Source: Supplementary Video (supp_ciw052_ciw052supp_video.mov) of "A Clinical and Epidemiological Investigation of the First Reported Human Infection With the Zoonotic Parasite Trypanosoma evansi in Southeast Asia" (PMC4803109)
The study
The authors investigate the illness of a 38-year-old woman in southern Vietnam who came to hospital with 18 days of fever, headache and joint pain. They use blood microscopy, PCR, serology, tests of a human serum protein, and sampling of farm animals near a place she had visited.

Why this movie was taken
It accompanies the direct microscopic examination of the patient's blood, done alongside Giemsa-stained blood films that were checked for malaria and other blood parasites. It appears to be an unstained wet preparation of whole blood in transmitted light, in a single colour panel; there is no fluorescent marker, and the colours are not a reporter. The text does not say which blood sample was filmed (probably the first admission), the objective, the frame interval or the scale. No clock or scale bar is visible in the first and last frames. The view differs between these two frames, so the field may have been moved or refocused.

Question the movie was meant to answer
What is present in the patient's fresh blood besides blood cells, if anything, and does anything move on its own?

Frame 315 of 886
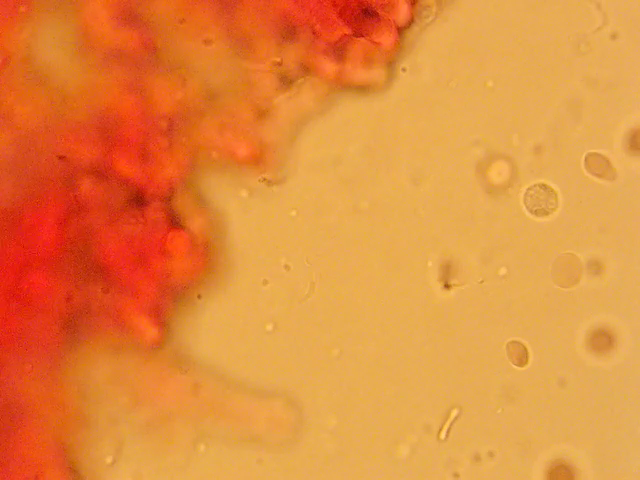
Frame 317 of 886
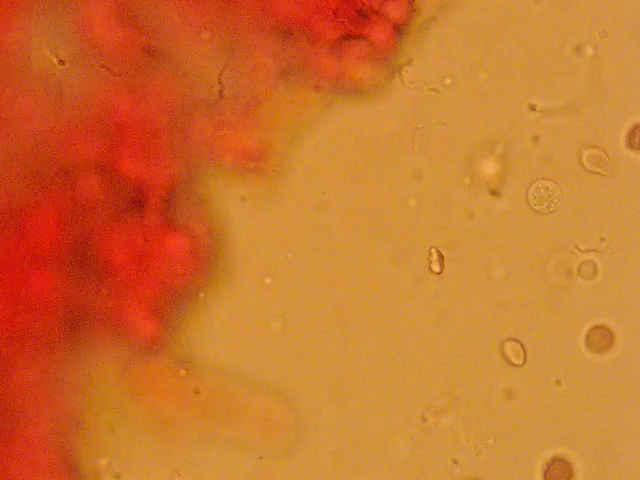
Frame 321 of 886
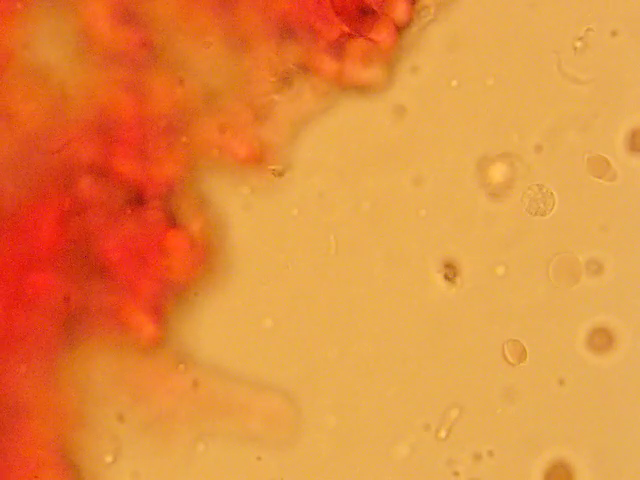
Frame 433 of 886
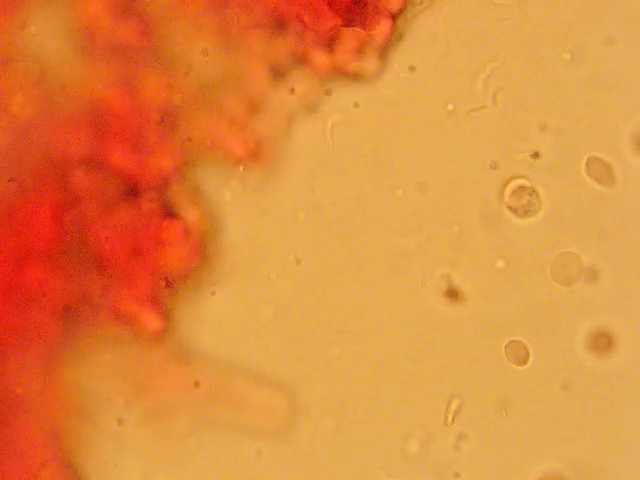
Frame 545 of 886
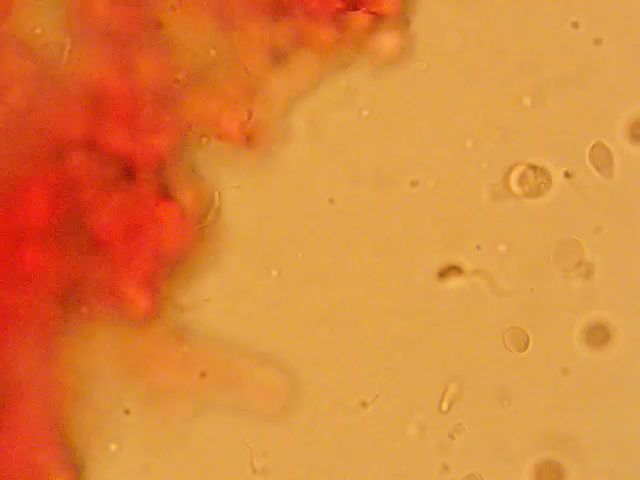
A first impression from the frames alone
A flagellate appears tethered to a small dark body and keeps turning it. Frames show the body as curved, oval, crumpled and elongated in turn. A thread emerges from it in many views and becomes a long wavy tail at frames 480, 506 and 545. The neighbouring oval red cell hardly moves, so bulk flow is an unlikely cause. Repeated chance overlap over about 300 frames is also unlikely. Inference: a parasite is attached to or entangled with a deformed red cell, platelet clump or debris. It could instead be one swollen or injured parasite whose own body is the dark part, which the notes did not consider.

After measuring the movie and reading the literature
A trypanosome seems tethered to one blood cell
In fresh blood from a patient with Trypanosoma evansi, a wriggling thread, most likely a parasite, stays joined to one small, folded, haemoglobin-coloured body (probably a red blood cell) that keeps turning and shifting, while a bead 40 pixels away and a nearby red cell hardly move.

The observation holds for one body in one movie; its causal half does not have a passing test. That beating turns the body was tested in two ways, and both came out null: the body does not shift along the thread, and its axis does not follow the thread once thread pixels are excluded. With scrambled, undated frames a beat-by-beat test cannot be run.

What is seen is a small brown body in open plasma that changes outline and position for several hundred frames while a wavy thread emerges from it. The file is locally scrambled: look-alike frames often lie about 28 apart, and two stage positions alternate near 519-547. I therefore re-sorted the frames using the scene with the body masked out. In that order the thread's direction changes by a median of 30 degrees between neighbours, against 91 at random, and the body steps 6.3 pixels against 16.0. Passing strangers would not give this continuity.

A long extension is attached to the body in 47 of 93 frames, against 2 at the oval red cell and 1, 2, 0, 0 and 13 at five plasma sites. The detector also fires on a pale red cell (70 of 93) and a round one (16), so it supports rather than proves the tether. The motion is local: 5.8 pixels per step, against 1.0 for a bead 40 pixels away and for the oval cell. The body's axis wanders (resultant 0.13), the oval cell's less so (0.74). A body with a thread remains at the right edge after the stage move.

The body is probably a small folded red cell: a smooth creased outline, and absorbance within the range of single red cells. Against this, its colour ratio is nearer the leukocyte's. A platelet clump, debris or a swollen parasite remains possible.

The paper mentions only motile parasites. Its supplement line and both figures do not discuss attachment. The nearest known work filmed carp trypanosomes anchored to red cells and leukocytes in fresh blood; T. vivax adheres to sheep red cells, and adhesion of T. evansi to mouse red cells is cited there. What is left is one live human-blood example.

Whether the parasite bends the cell, which earlier work says trypanosomes cannot do, is undecided: rotation of a pre-folded cell and refocusing explain the shapes equally well. I found no second clear example. Ordered high-speed imaging with a red cell membrane label would decide.

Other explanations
1. Chance overlap of passing parasites: 0.03. Against: thread direction is continuous (30 deg against 91 random, masked order); long extension in 47 of 93 frames against 0-2 at four of five empty sites and 13 at the fifth. Other parasites do pass (375-419) and stay separate by eye.
2. One swollen or injured parasite, the dark part its own body: 0.10. For: one thread, one body, and null coupling tests do not separate it. Against: thread emerges from different sides (76, -116, -156, 46 deg in successive epochs; this could also be the whole object rotating), creased red-cell-like outline and absorbance.
3. Platelet clump, debris or other cell as the body: 0.22. For: colour ratio nearer the leukocyte's. Against: smooth creased outline, no granules. The tether would still stand.
4. Bulk flow, drift or focus as the source of the motion: 0.02. Bead and oval cell step 1.0 px against 5.8. Focus changes do explain part of the shape change.
5. Several parasites in turn or together: 0.2, compatible with the best explanation.

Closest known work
PMC6759355 (opened, passages), the nearest: T. carassii in freshly drawn carp blood, filmed anchored to red cells or leukocytes by the posterior end with the flagellum free. Same: live parasite tethered to a blood cell. Differs: species, host; there the attached end is resolved.
PMC4884851 (opened, passages): T. vivax adhering to sheep red cells by flagellum or body (electron microscopy); cites similar adhesion of T. brucei and T. evansi to mouse red cells (originals not opened). Differs: fixed, animal blood.
PMC3499580 (opened, passages): T. brucei displaces red cells in mouse blood but is said not to deform them. Differs: no tether in the passages read.
PMC4752354 (opened, passages): T. evansi and others in wet blood films, tumbling and collisions; no lasting tether in the passages read.
Left as new: one live example in T. evansi-infected human blood, unremarked in its source.

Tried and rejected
Beat or rotation rate: not measurable (scrambled order, alternate frames, no interval). First red-cell template tracking failed at focus inversions. Thread direction against body displacement: null. Axis against thread: null after excluding thread pixels. Ring-energy thread test: two of five controls high; replaced by the connectivity test, itself non-specific on some cells. Second example sought: rod-like body on a red-cell pair in frames 1-177, no lasting thread; thread near the leukocyte and red cell pair (401-405, 455, 477, 503), intermittent and unproven. So 0 further clear examples. No scale in the movie.

